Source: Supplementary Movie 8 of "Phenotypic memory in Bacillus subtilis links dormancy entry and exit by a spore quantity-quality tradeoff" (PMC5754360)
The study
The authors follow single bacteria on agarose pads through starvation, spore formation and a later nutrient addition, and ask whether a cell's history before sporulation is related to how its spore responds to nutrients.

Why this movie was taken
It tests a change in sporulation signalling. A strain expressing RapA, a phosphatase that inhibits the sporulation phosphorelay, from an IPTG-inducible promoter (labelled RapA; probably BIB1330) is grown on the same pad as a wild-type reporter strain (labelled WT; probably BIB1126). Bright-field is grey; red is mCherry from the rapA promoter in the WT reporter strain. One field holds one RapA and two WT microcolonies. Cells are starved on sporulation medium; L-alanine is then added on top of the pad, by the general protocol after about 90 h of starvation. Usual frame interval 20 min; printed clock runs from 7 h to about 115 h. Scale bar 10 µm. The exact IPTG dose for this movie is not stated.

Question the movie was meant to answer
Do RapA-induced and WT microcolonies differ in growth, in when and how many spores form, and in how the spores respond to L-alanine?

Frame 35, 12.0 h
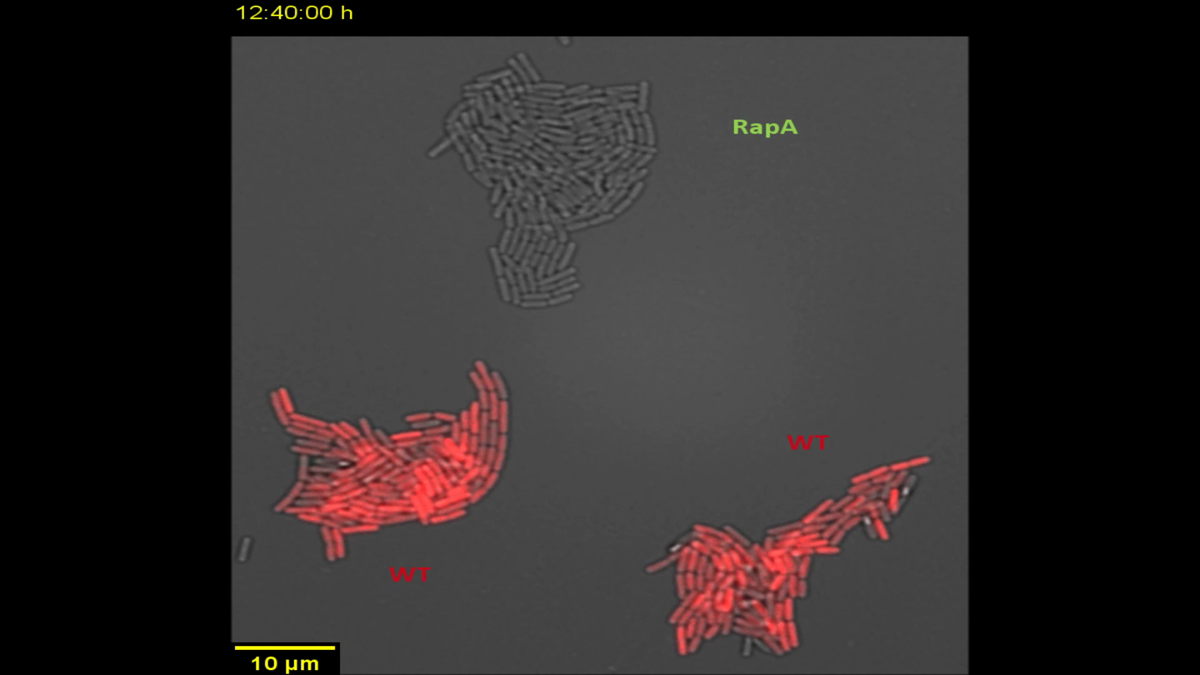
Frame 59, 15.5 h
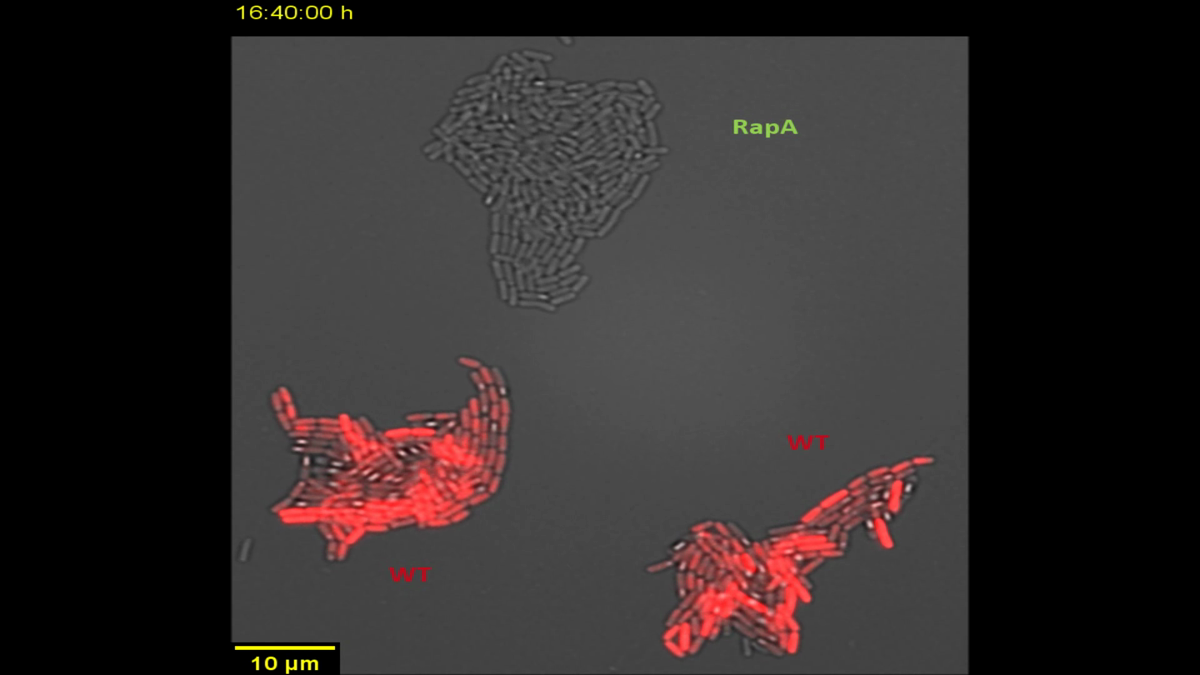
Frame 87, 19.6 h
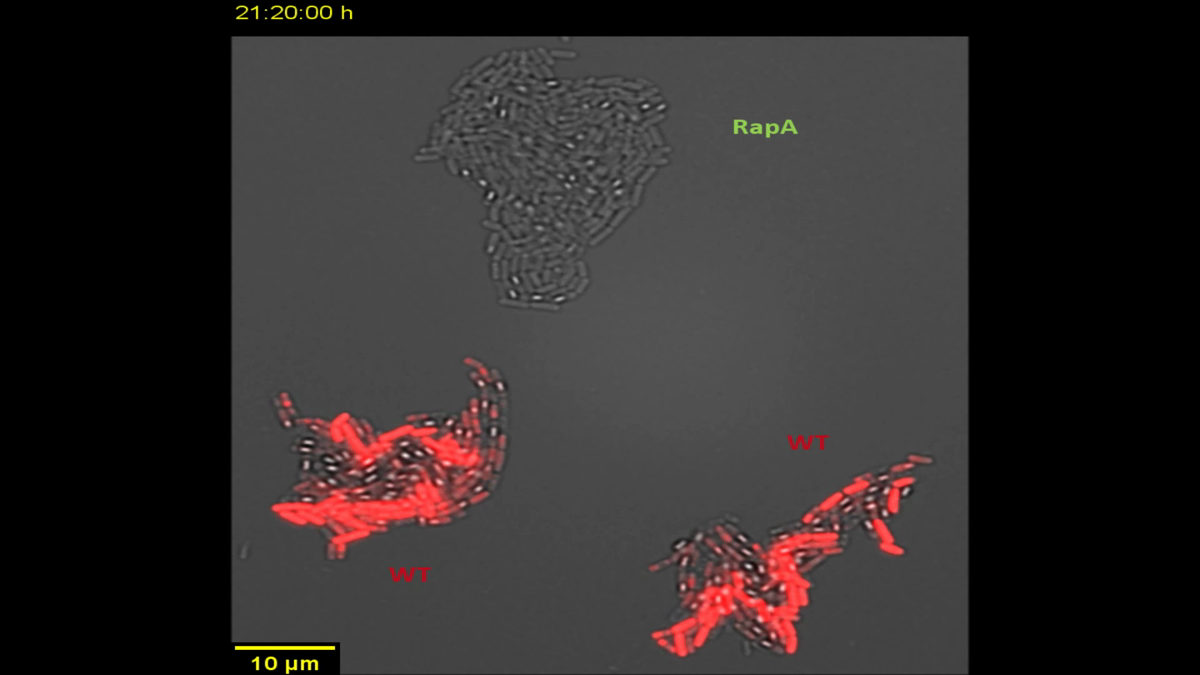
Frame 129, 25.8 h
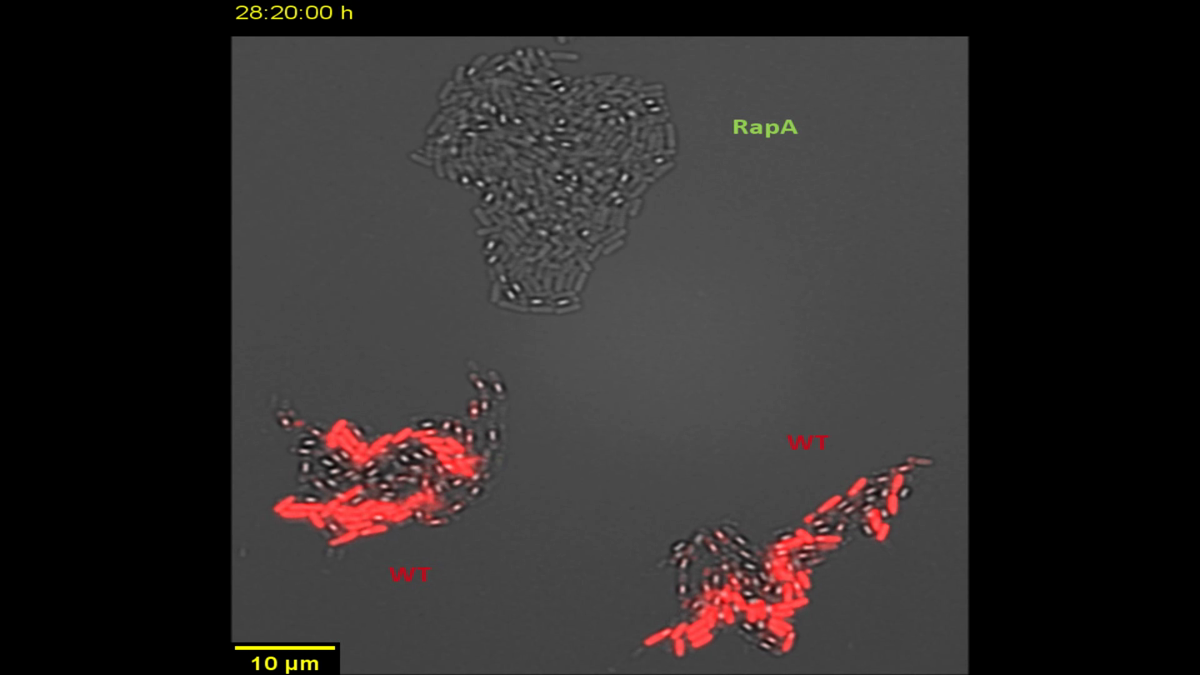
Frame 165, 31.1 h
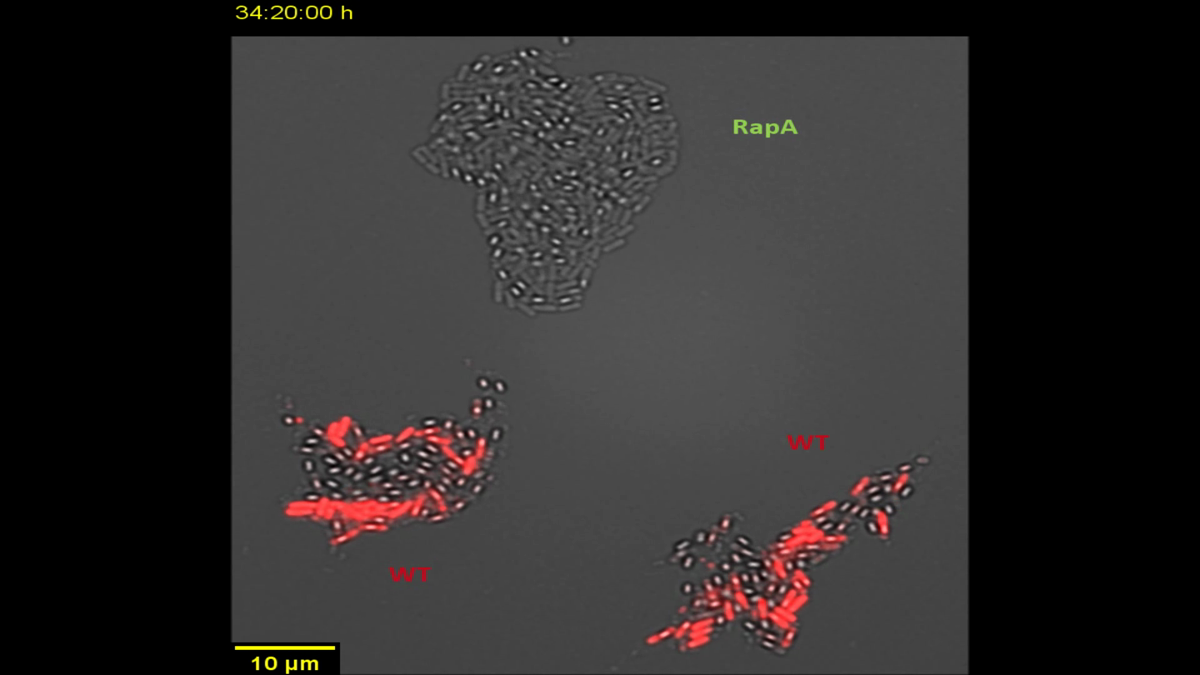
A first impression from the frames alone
WT sporulation timing is patchy, whereas RapA sporulation timing looks scattered. Seen: WT cells form contiguous territories, a spore-filled centre or flank beside continuous bands of high-mCherry rods that sporulate hours later. In the RapA microcolony the first forespores appear singly across the whole layer, and uncommitted rods lie between them for more than 10 h. Known: siblings in a surface microcolony tend to stay adjacent, so patches can reflect lineage. Inference: endogenous rapA promoter history may give WT lineages a shared commitment time, and imposed RapA may flatten that lineage difference, leaving mainly cell-to-cell noise. The notes treat RapA as a delay only, not as a change in the spatial structure of timing.

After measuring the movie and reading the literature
Patchy spore timing is weak; RapA contrast unproven
Neighbouring wild-type bacteria form spores at only slightly similar times, and whether one RapA-induced colony lacks this cannot be settled, because the visible contrast partly comes from a red marker that only the wild type carries.

First, what is missing: only one RapA colony exists, sisters were not traced, and no rapA deletion or dose series is available. The cause proposed by the first reader is therefore untested.

When starved Bacillus cells form spores, relatives lying together might commit together. The reader saw patches in wild type and scatter under RapA.

RapA forespores do come late (median 37.7 h against about 19-20 h) and over a longer time, among waiting rods. Red bands of delayed rods are present in 2 of 2 wild-type colonies, and spore redness follows measured time (rho about 0.8). RapA cells carry no red, so such bands could not show there.

From bright-field alone the picture is weaker. Of 342 tracked spores, timing is shared between neighbours in 1 of 2 wild-type colonies (WT1, I 0.17-0.24; WT2 about 0), and in RapA is -0.03 to 0.07, with p 0.026 at one threshold of three. Compared with random placement in the outline, first forespores are clustered in all three colonies, RapA at 4 of 4 frames. Thus RapA's first spores are not singly scattered, although uneven visibility or non-sporulating cells could add to this clustering.

Evidence for a real contrast remains. With one tracker, 6 of 8 colonies without sporulation-timing induction are weakly patchy (mean of all eight 0.12), and RapA (0.008) is below 8 of 8, although WT2 (0.013) is nearly the same; z is -1.85. No RapA window of 71 spores reaches WT1. WT1's earliest spores also adjoin each other more.

Part of RapA's deficit may be measurement. Its sparse half gives 0.03-0.08 and its crowded half -0.11 to 0.00, and its timing is less repeatable. Yet adding noise to WT1 still leaves 0.12-0.16, so noise alone does not explain everything. The two trackers also disagreed on some Movie 4 and 5 colonies, and Movie 7 was unusable.

The source paper says early and late spores show no obvious spatial pattern (Fig. 2). Fig. 10c shows this same experiment only after sporulation. A biofilm study I opened links a regulator to where sporulation peaks, on a much larger scale.

Verdict: the delay and red bands are real; the clear patchy-versus-scattered contrast is exaggerated by the one-sided reporter and slow emergence. A modest loss of neighbour similarity under RapA is possible (about 22-25%) and needs more colonies.

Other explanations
(a) Imposed RapA lowers neighbour correlation: about 25%. For: lowest of 9 colonies. Against: WT2 equal; outline clustering equal; sparse half near controls; n=1. Endogenous rapA history as the cause is untested.
(b) Crowding and tracking noise hide RapA patchiness: likely contributor. For: dense/sparse split; simulated I 0.19 falls to 0.12 or 0.06 with noise. Against: degraded WT1 stays 0.12-0.16.
(c) Edge gradient: not supported; time against centre distance rho -0.14 (p 0.053), -0.07, 0.01. WT1 time varies with y (rho 0.30).
(d) Outline clustering reflects poor visibility in the thick middle or non-sporulating cells: possible, not separated.
(e) Red bands include cells that later lysed, left out of the spore analysis: possible, not counted.

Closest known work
PMC5754360 (opened, source): same colonies; reports delay, heterogeneity and no obvious spatial pattern; no RapA spatial test in passages read.
PMC7031267 (opened, passages): sporulation and sigmaB form a gradient across biofilms and raised sigmaB shifts the sporulation peak; same idea that a regulator changes spatial structure, but biofilm scale, not neighbours in a microcolony, not RapA.
PMC5289222 (abstract only): growth slowdown controls Spo0A.
Veening 2008 PNAS on inherited sporulation fate: memory only; the id I tried (PMC2393751) is not in the open collection.
Left as new: a weak neighbour correlation in WT-like colonies, and an unproven lower value in one RapA colony.

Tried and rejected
Tests that cannot be run here: sister-sister correlation (lineages not traced), more RapA colonies, rapA deletion, IPTG series. First trackings of Movies 4 and 7 broke at focus dips; Movie 4 redone, Movie 7 dropped. KinA colony: 22 spores, too small. In a check the WT2 box gave 58 spores and RapA's first frame was poor (139 spots, 40 tracked). Some early rings in a check fall on non-bright spots. My first report's claim that the contrast is mostly illusory was withdrawn after a check.

